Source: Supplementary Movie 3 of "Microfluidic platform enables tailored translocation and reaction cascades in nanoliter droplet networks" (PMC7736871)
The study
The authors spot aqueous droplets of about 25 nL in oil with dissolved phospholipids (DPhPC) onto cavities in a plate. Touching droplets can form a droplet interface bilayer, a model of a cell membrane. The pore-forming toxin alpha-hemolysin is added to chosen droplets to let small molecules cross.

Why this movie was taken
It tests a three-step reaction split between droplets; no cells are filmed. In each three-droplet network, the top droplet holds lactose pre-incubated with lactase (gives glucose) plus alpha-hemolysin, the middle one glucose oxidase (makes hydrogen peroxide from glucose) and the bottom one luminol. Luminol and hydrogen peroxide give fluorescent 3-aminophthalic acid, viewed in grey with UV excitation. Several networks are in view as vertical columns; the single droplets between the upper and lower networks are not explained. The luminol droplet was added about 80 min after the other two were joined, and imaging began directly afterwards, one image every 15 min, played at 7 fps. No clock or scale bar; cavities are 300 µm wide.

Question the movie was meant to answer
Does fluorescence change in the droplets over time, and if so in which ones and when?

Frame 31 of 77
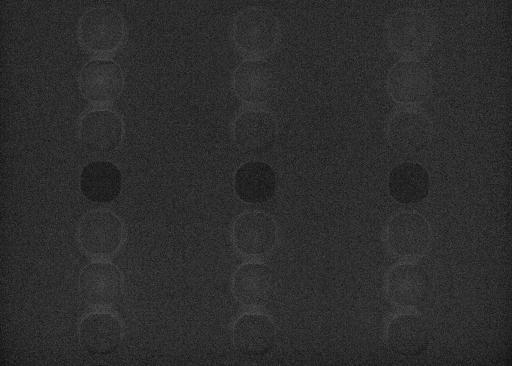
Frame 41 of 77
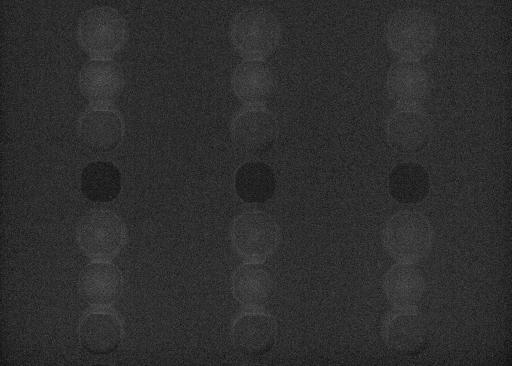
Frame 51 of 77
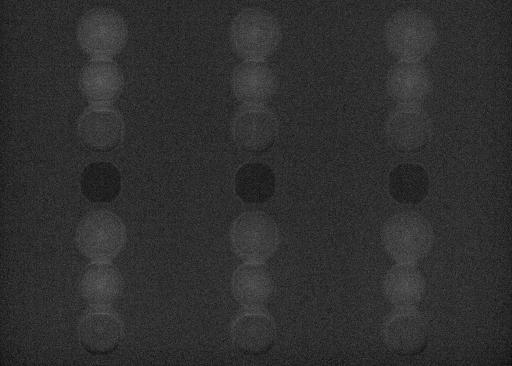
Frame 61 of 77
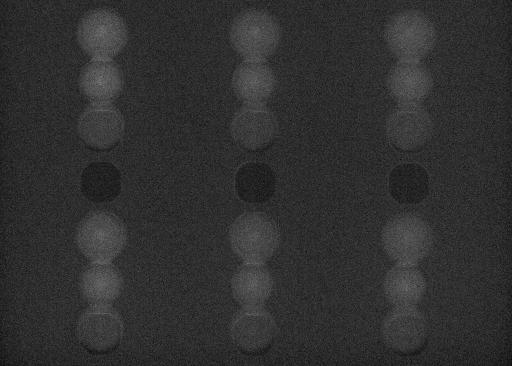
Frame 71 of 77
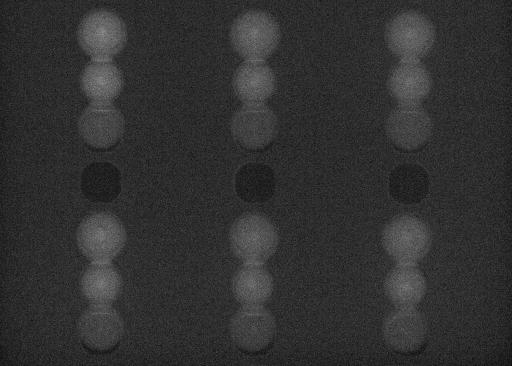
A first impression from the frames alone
Fluorophore accumulates against its source: the luminol droplets end as the dimmest compartment. Seen: the luminol droplets start as the only bright compartment. From about 5-7.5 h both enzyme-side droplets outshine them, and the gap widens to the end in all six networks. Established: passive sharing can equalise compartments but cannot by itself make both receivers brighter than the source. 3-aminophthalate carries more charge than luminol. Inference: neutral luminol enters, is oxidised on the enzyme side, and the charged product is retained there, so reaction plus selective permeability acts as a chemical trap. Simple weak-acid partitioning of luminol is a poor alternative. Gluconic acid should acidify the enzyme side, which would favour less luminol there. A pH or protein-binding effect on brightness remains open.

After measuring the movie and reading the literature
Luminol droplets end dimmest, as the paper plots
In all six three-droplet reaction chains filmed, the luminol droplet starts brightest and ends at about half the brightness of its two neighbours, which the source paper already plots and explains by slow leakage of the product back to it; the movie alone cannot prove that cause.

The observation is correct in 6 of 6 networks of this one movie. At the first frame only the luminol droplets are bright. Their fluorescence falls for about three hours, then climbs. The glucose oxidase droplet passes the luminol droplet at 2.0-2.5 h and the lactose/lactase droplet passes it at 5.0-6.0 h. At the end both are 1.77-2.05 times as bright, measured above the single cavity in the same column, which stays flat. Saturation, repeated frames, lamp drift and a narrower luminol droplet do not explain it. Summed signal rises 5.4- to 7.3-fold, so luminol moving about is not enough: new fluorophore forms, or existing fluorophore becomes much brighter.

The paper already contains this. Fig. 5b plots the same curves for 30 networks with both crossings and the final twofold gap, and Fig. 5c shows the images. The text says the reaction occurs in the central droplet, that product crosses at once through the pore, and that the luminol droplet brightens slowly by passive permeation of product. Controls without alpha-hemolysin or lactase show no product.

The mechanism in the finding is not settled. The deciding experiments, loading authentic 3-aminophthalic acid into pore-free pairs and reading pH in each droplet, cannot be done from the movie. Models give a mixed answer. If the product is equally bright everywhere, slow return of product beats equal exchange in 6 of 6 networks. But a rival in which product exchanges as fast as luminol and is only 0.50-0.60 as bright in the luminol droplet fits better still in 6 of 6, with as many free parameters. The tris buffer is weak (10 mM), so a pH difference is possible, and the no-lactase control also removes acid production. I still favour slow return, at about 60%, because it needs no unexplained brightness effect. That charge is the reason was not tested, about 35%.

The phrase 'against its source' misleads under either reading. Luminol is the precursor; the fluorophore is made in the middle droplet and spreads from there, quickly through pores to the top and, on the favoured reading, slowly through bare lipid to the bottom. No uphill movement is needed.

The nearest other paper I opened, from the same group, finds that fluorescein crosses such bilayers more slowly when more ionised and that calcein does not cross (PMC8014892). Trapping of a product made from a permeant precursor is standard in cell staining (PMC4405334). Nothing beyond the untested charge-trap wording remains new, so I score it low.

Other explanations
1. Compartment-dependent brightness (pH, protein, path length, or an equivalent uneven partition): about 30%. For: best fit in 6 of 6, and only 10 mM tris beside converted 25 mM lactose, so acidification is possible. Against: it cannot by itself give the order of rise, needs an unexplained twofold effect, and no pH was measured. The no-lactase control does not exclude it, as it also lacks gluconic acid.
2. Equal exchange with simple lag, equal brightness: about 3%. Worst fit in 6 of 6, RMSE 2.20-2.99.
3. Redistribution of luminol alone: about 3%. Total rises several-fold; no-lactase still stays dim.
4. Imaging artefact or shrinkage: about 4%. Single cavities flat, luminol droplet not narrower. Slow shrinkage noted by the authors may steepen late curves, and the luminol droplet does shift upward in its cavity.

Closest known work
PMC7736871 (source, opened): same observation and nearly the same explanation; no charge argument seen.
PMC8014892 (opened, passages): nearest other paper. Same group, droplet bilayers. Fluorescein permeates more slowly at pH 7.4 than at pH 6, related to ionisation, and calcein does not permeate. Same principle, no reaction.
PMC4405334 (opened, passages): carboxyfluorescein diacetate enters potato cells and esterases release membrane-impermeant, fluorescent carboxyfluorescein that accumulates. Same trap principle, in cells.
PMC5172200 (abstract opening only): transporter-driven transport in droplet bilayers; different mechanism.
Left as new: only the charge-trap wording, which is untested.

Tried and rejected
Saturation and repeated frames: none seen. Lamp drift: flat. Narrower luminol droplet: not supported. Equal exchange, equal brightness: worst in 6 of 6. My first claim that the fit favours a trap: withdrawn, because the brightness rival fits better in 6 of 6. In that rival the product of the fit's r, g and exchange terms is not a measurement, and top-middle rates are poorly determined, so neither is used. The fit also ignores shrinkage and peroxide entering the luminol droplet. Movies 1 and 2 as controls: different chemistry. Late overtaking of the middle droplet by the top one (frames 66-75, 4 of 6 networks): small and within the overlapping bands of Fig. 5b.

